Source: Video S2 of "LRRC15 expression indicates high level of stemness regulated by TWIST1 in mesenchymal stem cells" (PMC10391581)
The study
The authors lower or raise the transcription factor TWIST1 in cultured mouse and human mesenchymal stem cells (MSCs), and look for a cell-surface protein that could be used to judge MSC quality before transplantation.

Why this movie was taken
It is the TWIST1 knockdown half of a pair; Video S1 shows the control cells given scrambled RNA. The cells are primary human bone marrow MSCs treated with "siTWIST1", which for human cells was an LNA GapmeR antisense oligonucleotide against TWIST1. Single panel, greyscale transmitted light (it looks like phase contrast), with no fluorescent marker. The movie covers 24 h played fast forward in about 257 frames, so roughly 5.6 min per frame if evenly spaced. No clock or scale bar is seen in the frames, and the time between treatment and the start of filming is not given. The file was matched to Video S2 by file order; nothing printed in the frames confirms it.

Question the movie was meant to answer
How do human MSCs treated against TWIST1 behave over 24 h, in their movement, shape and number?

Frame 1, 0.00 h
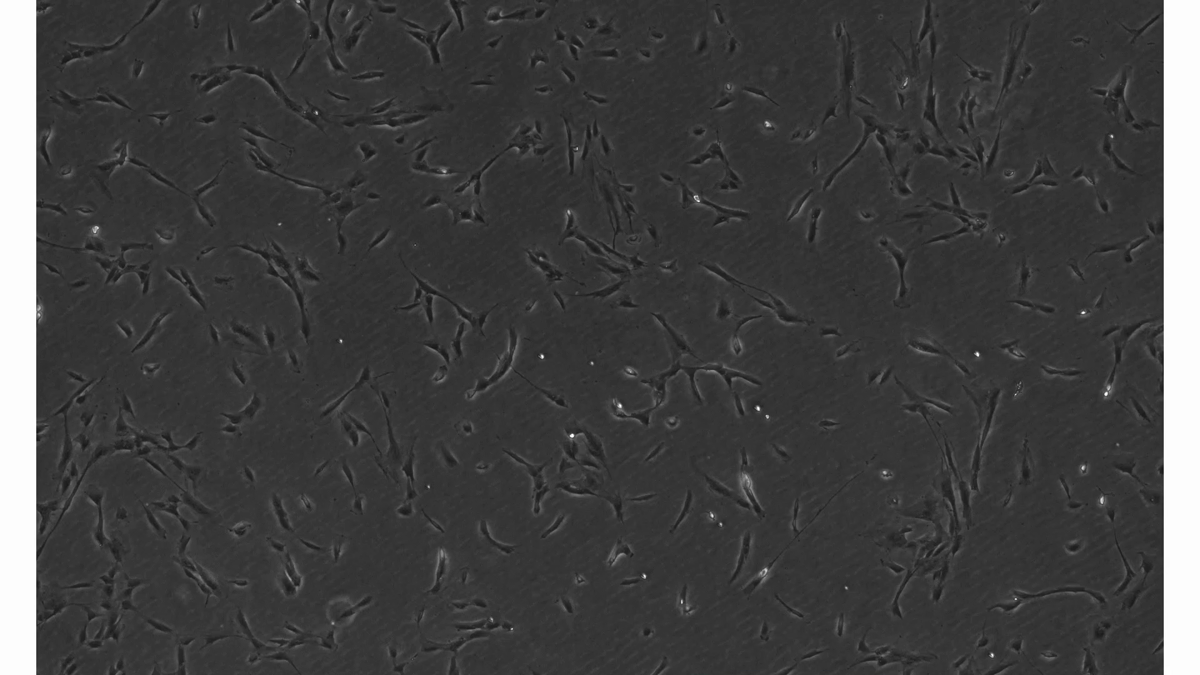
These are primary human bone marrow mesenchymal stem cells, stromal cells that grip the culture surface through integrin adhesions, push forward with actin-driven lamellipodia and pull up their rear by myosin II contraction. TWIST1 is a bHLH transcription factor that in other work helps keep such cells immature and proliferative and restrains senescence. The GapmeR pairs with TWIST1 RNA and directs RNase H to cut it, so any effect should appear only as existing protein and its downstream products decline. The next 24 h test whether treated cells still migrate, hold their shape and divide.

At the start the population is attached and sparse, with wide bare ground between cells. Most cells are flat, phase-dark spindles, from short and compact to very elongated, so tension and adhesion are largely organised along one axis. Many touch end to end in chains and branching groups, while others are solitary. One forked cell in the close-up ends in a broad, thin edge, probably a lamellipodium. The few rounded, bright bodies could be dividing cells, loosely attached cells or dead remnants; one frame cannot separate these. Nor can it show knockdown: nothing here reports TWIST1, and the spindle form is ordinary for these cells.

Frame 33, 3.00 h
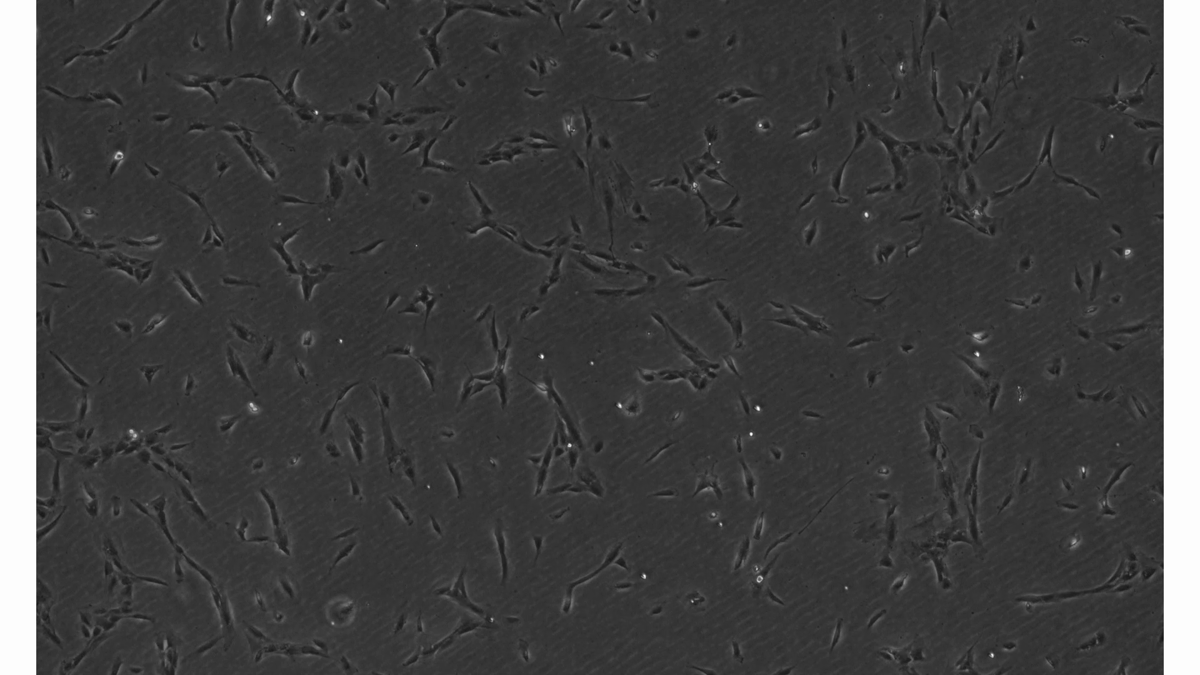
The treated cells crawl slowly but keep remaking their contacts, so the migration machinery works at this stage, at low speed. A typical isolated cell shifts by only about a quarter of the length of its dark body in half an hour, and only a few in a hundred such shifts cover a full body length; in the scrambled-RNA movie the typical shift is about 1.4 times as large at this stage. Chains and branched groups break and re-form: the branched group near the middle of the culture loses its original layout, while a long end-to-end chain assembles above it. The contacts are therefore temporary, probably cells meeting, gripping one another and pulling apart as actin protrusion and myosin contraction continue.

Motility is uneven. In the close-up, two long, thin-tailed cells hold almost the same place and arched arrangement while smaller neighbours pass, possibly because their adhesions turn over more slowly.

Some treated cells still complete mitosis. At least six round up, brighten, pinch into a tight doublet and flatten again as two cells between about 1.2 and 2.6 h, including the bright doublet at 1.97 h. The tiny bright specks that never move are more likely debris. Spindle shape and the number of spread cells hold steady. Slower crawling than in the control suits the treatment, but nothing here ties it to TWIST1 itself.

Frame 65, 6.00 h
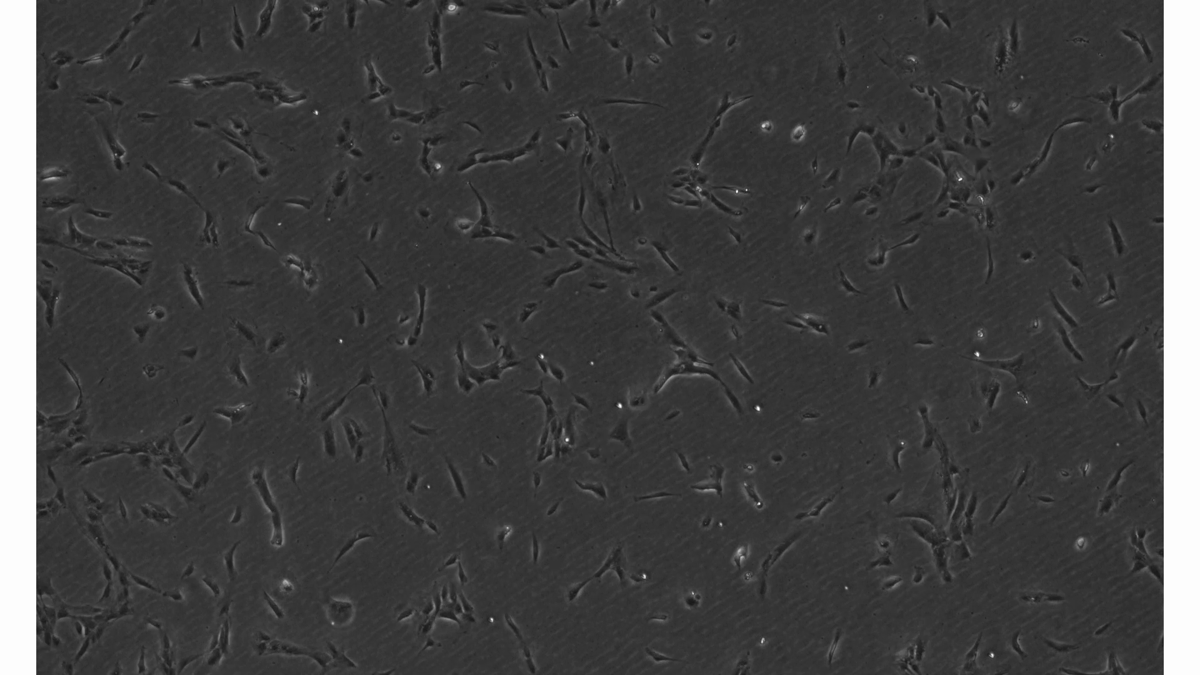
The treated cells still pull actively on the culture surface and on one another, so their adhesion and contractile systems remain effective at 6 h. In the close-up, a compact cluster rearranges by about 4 h into a three-armed group. Its smooth, inward-curving edge is then held between spread-out arms, a shape expected when myosin II tension acts between firm integrin anchors. Nearby groups are less stable: the triangular group below draws together and then loosens, and the cross-shaped one contracts and loses its layout.

One very large, thin cell stays almost in place amid this traffic. Its faint lengthwise streaks are possibly actin stress fibres, which would fit strong adhesion and slow migration. In other work such flattening can accompany senescence, but this cell was already flat at 3 h.

Division continues at a low rate: three more cells round, split into bright doublets and flatten as pairs, at about 3.2, 4.1 and 5.4 h. Not all rounding is division: one bright, round cell persists through all three hours, longer than mitosis usually lasts, so poor attachment or death is likelier. A second is rounded beside it by 6 h, its fate still open. The number of spread cells shows no clear change, although bright, rounded bodies become slightly commoner.

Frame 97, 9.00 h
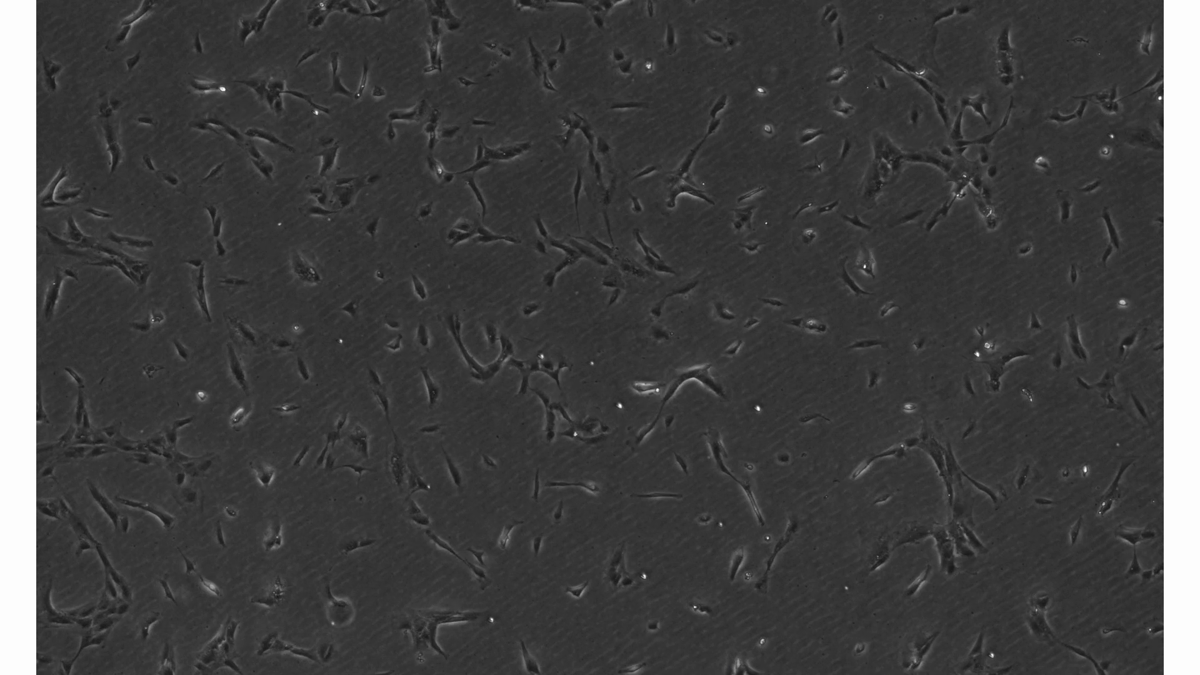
The treated cells still build shared tension and then release it at individual anchors, so adhesion turnover and contraction both work at 9 h. In the close-up, a long string of cells bridges to the flat group at lower right by 7 h and persists for about an hour. Its far end then lets go, and by 9 h it has shortened into a bright-edged arm against that group, as expected if myosin II pulls after an anchor fails; active migration could contribute. The three-armed group loses its upper arm, leaving an arch that still keeps its taut inner curve. The fan-shaped bundle above extends a side arm by 7.5 h and loses it by 8.5 h.

Of the two neighbouring bright cells, one stays round, again suggesting poor attachment or death. The other elongates and has left or re-spread by 9 h, so division is possible but unproven. Elsewhere, division is clear: three cells pass through rounding and a tight doublet to a flattened pair, two near 7.3 h and one near 8.3 h.

Across the culture, the first population shift now appears. Spread, dark cell bodies fall from about 380 to 345 in view, while bright, rounded or drawn-in bodies rise from about 135 to 185. Some cells are therefore losing spread area faster than others regain it, probably through weaker adhesion, although spindles still dominate.

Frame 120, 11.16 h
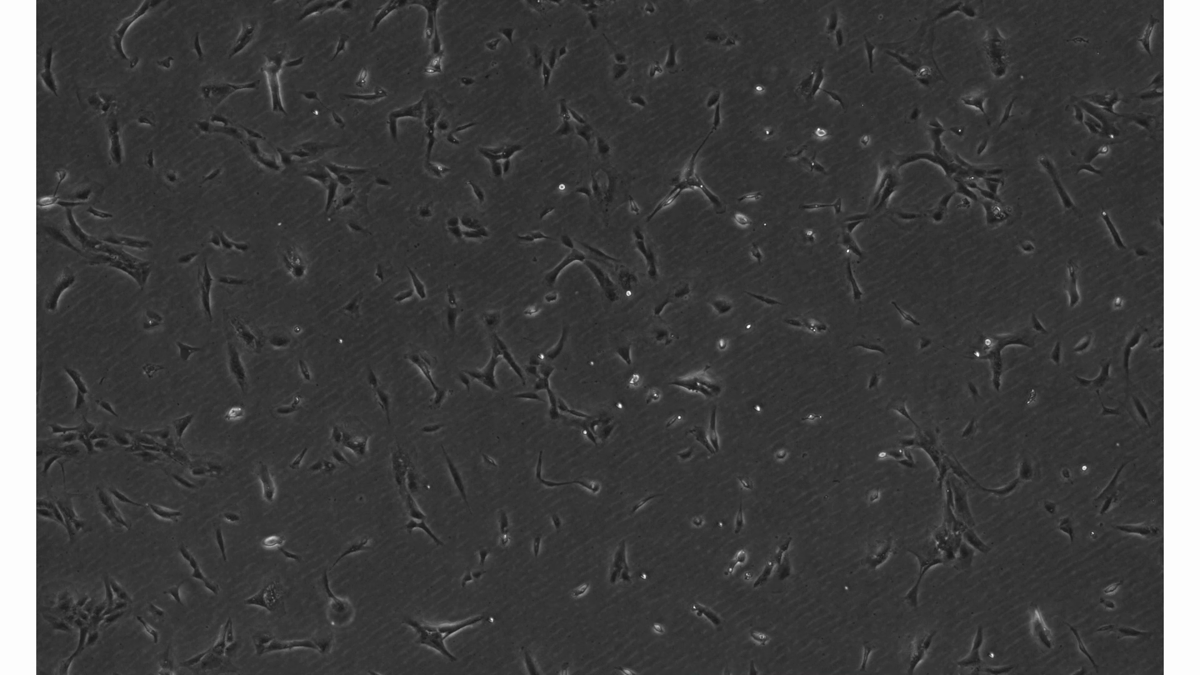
The treated cells dismantle one tensioned assembly while building others, so contraction and adhesion remain dynamic at 11 h. In the close-up, the taut arch loses its long lower-left arm by 9.4 h, then shortens into a compact, spindle-like group by 11.2 h. The abrupt loss followed by slower shrinkage fits failure or departure of an anchor, then myosin-driven contraction and cells leaving. The tailed group above goes the other way: it draws in around 9.75 h, then extends a new lower-left arm from about 10.4 h while its long upper tail holds. The large branched group at upper right opens into a curved, ring-like arrangement, probably as cells re-anchor around the bare ground.

A bright cell beside the shrinking arch rounds at 10.1 h and partly re-spreads; two small bright bodies lie there at 11.2 h. Division, fragmentation or a neighbour's arrival could explain them. Three other cells divide clearly, rounding into a doublet and re-spreading as two, at about 9.8 h and twice near 10.7 h.

These births do not offset the loss of spreading. Spread cell bodies fall from about 345 to 300 in view and bright, rounded ones pass 200, so the shift that began before 9 h continues. Its cause cannot be read from shape alone.

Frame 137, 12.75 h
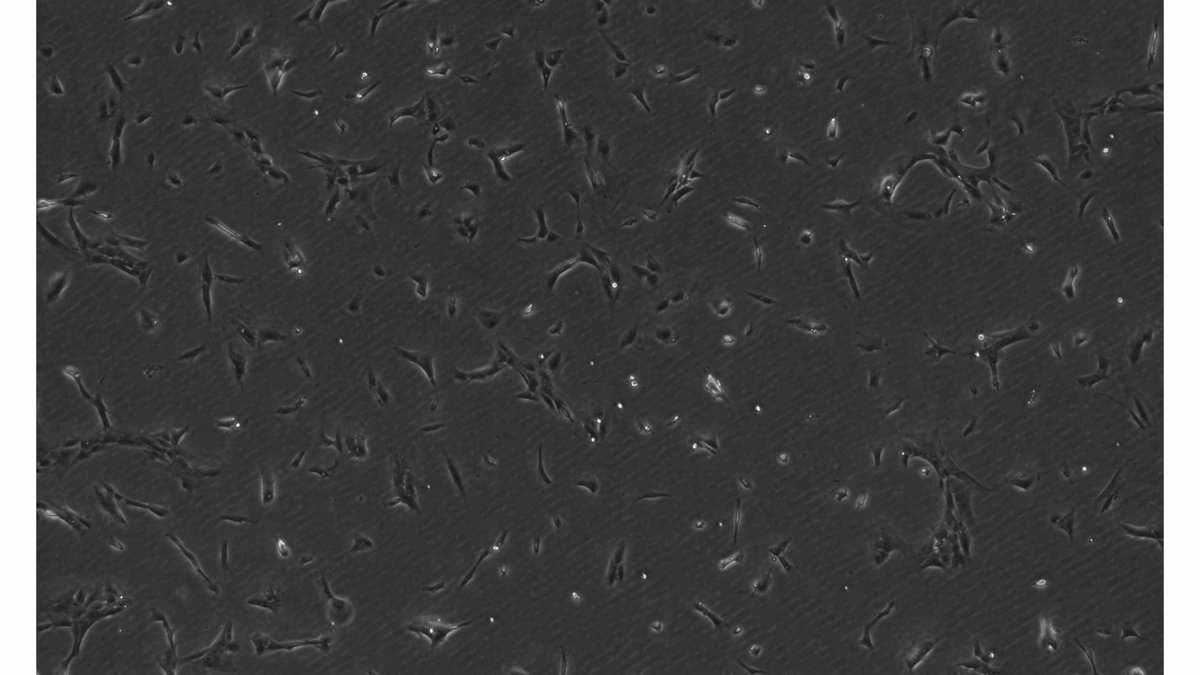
The treated cells' shared structures now lose anchors one after another, and contraction gathers what remains. In the close-up, the tailed group loses its long upper tail by about 11.7 h while its right arm lengthens. Its lower-left arm holds until 12.2 h, then fails within about a quarter of an hour, and the group closes into a narrow bundle. Adhesions probably gave way under myosin II tension, though cells may also have crawled off. The curved group nearby keeps its taut arch but loses its links to the chain beside it. Elsewhere, a chain at lower left gains an upward arm, so assembly continues.

The compact remnant of the earlier arch pulls in from 11.4 h, becomes tall and bright-edged by 12 h, and is ragged at 12.75 h. Such gradual detachment could precede blebbing and death, but overlapping cells re-spreading is possible; division looks less likely.

Two cells elsewhere divide clearly, at about 11.3 and 11.7 h, each passing through a tight doublet and flattening as a pair. Spread cell bodies still decline, from about 300 to 270 in view, and the larger bright, drawn-in bodies become commoner, so loss of spreading continues to outrun births.

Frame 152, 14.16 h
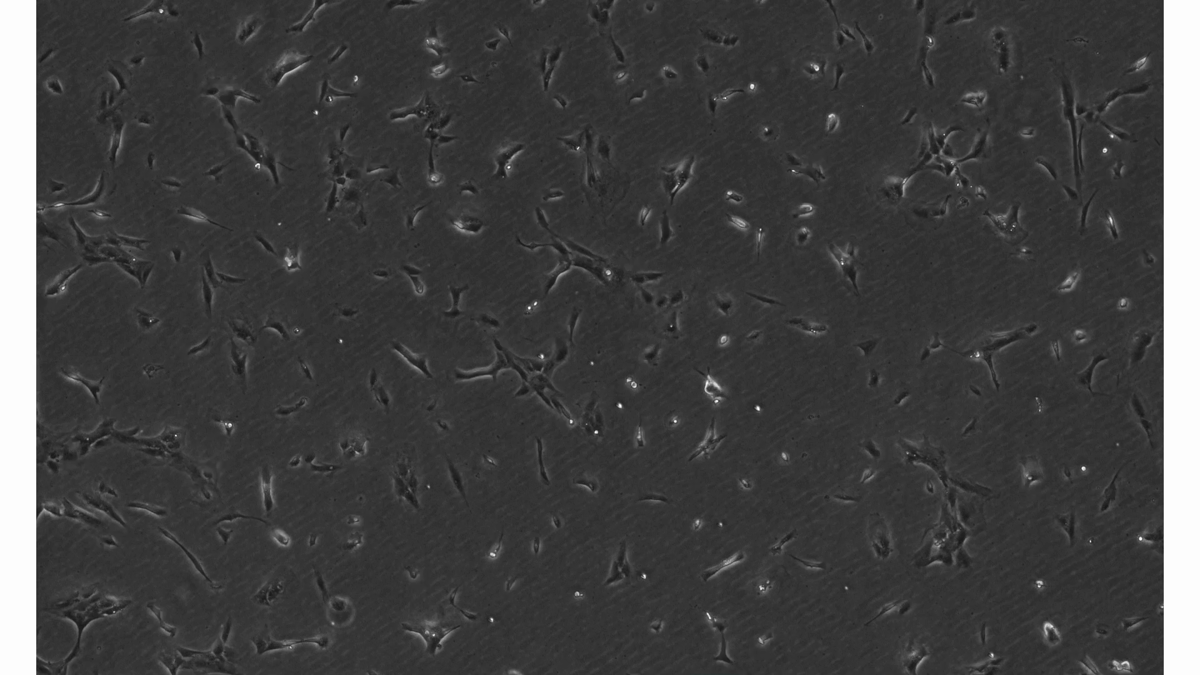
The treated cells can still leave a group under their own traction, so front protrusion and rear release both work at 14 h. In the close-up, the narrow bundle sends a cell downward from about 12.9 h. The cell draws its link into a fine thread by 13.9 h and is separate by 14.2 h. A leading cell crawling against a persistent contact would do this, with the tether failing last; simple contraction of the bundle would not.

The arch just below is recruiting: it joins cells at its upper left by 13.5 h, then small cells at its right, becoming a longer branched chain while one inner curve stays taut. Elsewhere the ring-like group closes up and loses cells at its lower edge, and the lower-left chain loses its new upward arm.

The ragged bright remnant has not fragmented. It regains a clean, angular outline with fine projections by 14.2 h, which weakens my suggestion of death and favours overlapping cells still anchored.

No cell passes clearly through the doublet stage that marked the earlier divisions. Spread cell bodies fall further, from about 270 to 240 in view, while bright, drawn-in ones rise to match them in number, so the culture as a whole is losing spread area.

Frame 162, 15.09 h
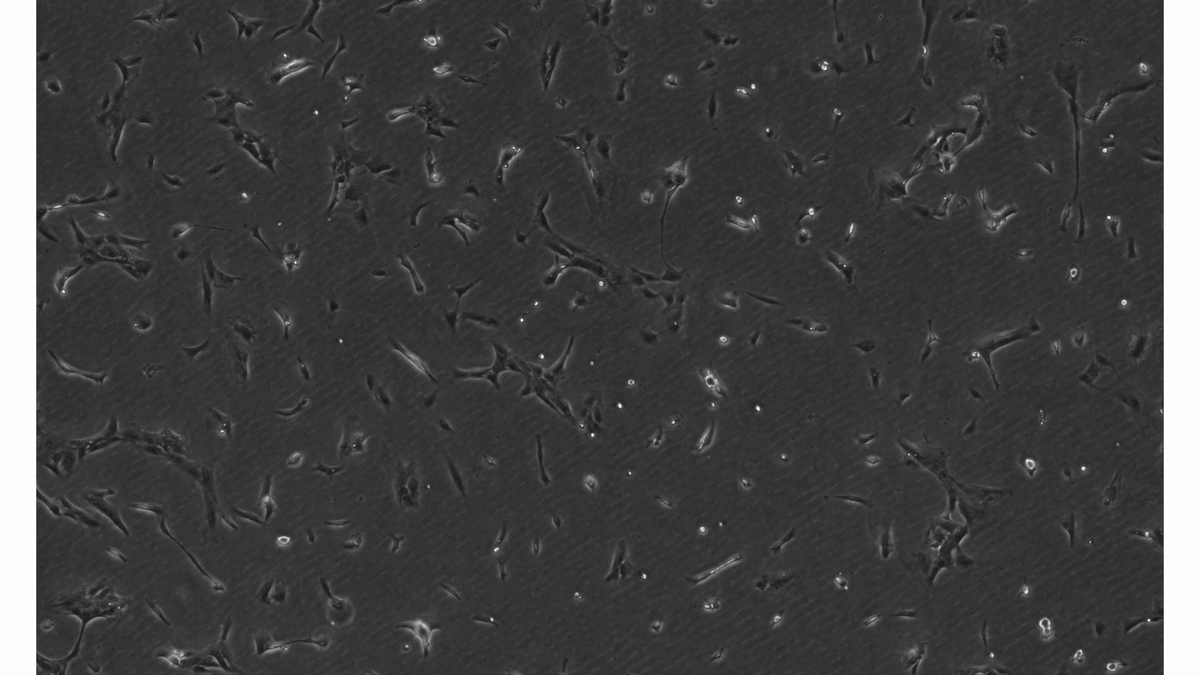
The treated cells stretch some links into very thin tethers while others fail, so protrusion, adhesion and myosin II tension remain active at 15 h. In the close-up, the lower cell below the compact bundle reaches the branched chain by 14.6 h, and its trailing link becomes a long thread that still holds at 15.1 h. If this is the pair I called separate at 14.2 h, a faint tether probably persisted or re-formed.

The ring-like group holds bare ground open until about 14.8 h, then its right arm swings in and it narrows into a bright-edged band, as expected when an anchor yields and contraction gathers the cells. Its left-hand cell keeps a broad, thin edge, probably a lamella.

One arm of a forked group pulls away by 14.4 h as a small, bright, rounded body and elongates by 15.1 h. Departure of an overlapping cell fits better than division. The angular bright remnant persists as a more compact body, its state unresolved.

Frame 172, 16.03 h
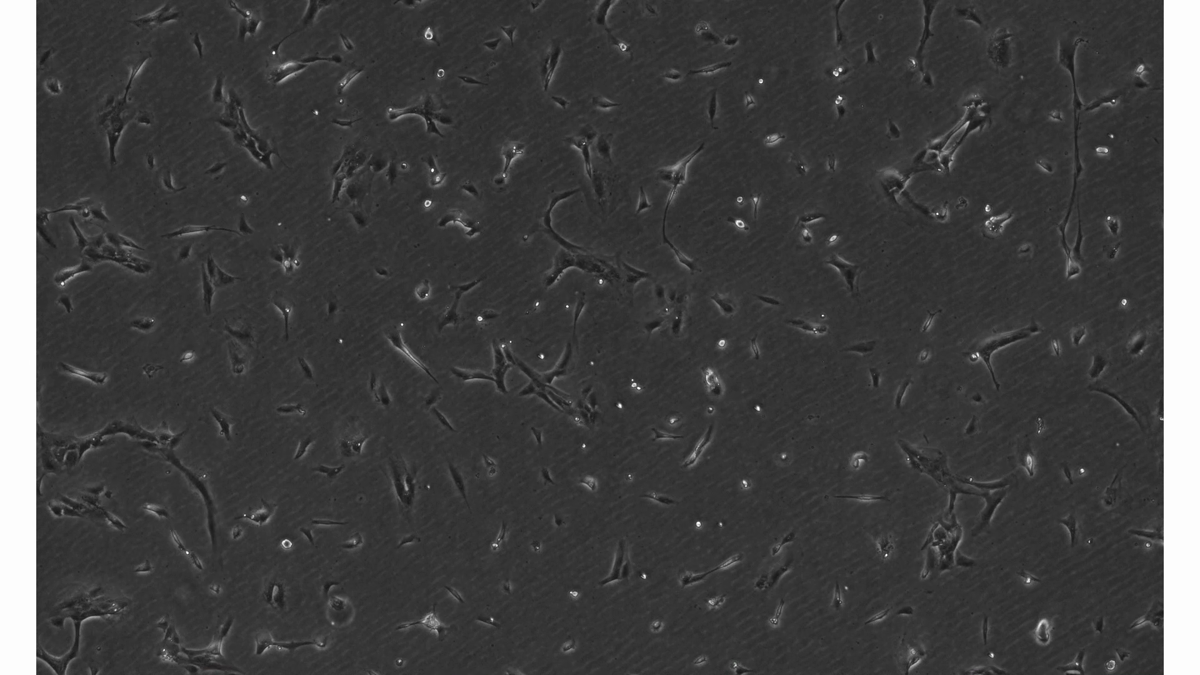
The treated cells redirect tension along fewer axes, and new contacts form as others fail, so adhesion and contraction remain effective in the cells that are still spread at 16 h. In the close-up, the former ring-like group continues to narrow: its remaining opening stretches into a slit by about 15.75 h, flanked by two straight, bright-edged strands. Myosin II pulling between anchors at both ends would produce this, while the left-hand cell keeps its broad edge and lower arm.

One small three-pointed cell stretches toward the forked group at 15.56 h, then loses contact and shortens into a bright, compact body by 15.75 h. Quick recoil followed by modest re-elongation fits tether failure better than division, because the second spindle beside it was already present. Two long tails farther right converge on a bright rounded cell by 15.56 h and hold it; that cell then looks more angular, probably under tension.

The bundle's thin tether near mid-culture persists. No clear division is visible. Spread cell bodies number about 200 in view, roughly half the starting count, and bright, rounded or drawn-in bodies now outnumber them, so rounding has become a change of the whole population.

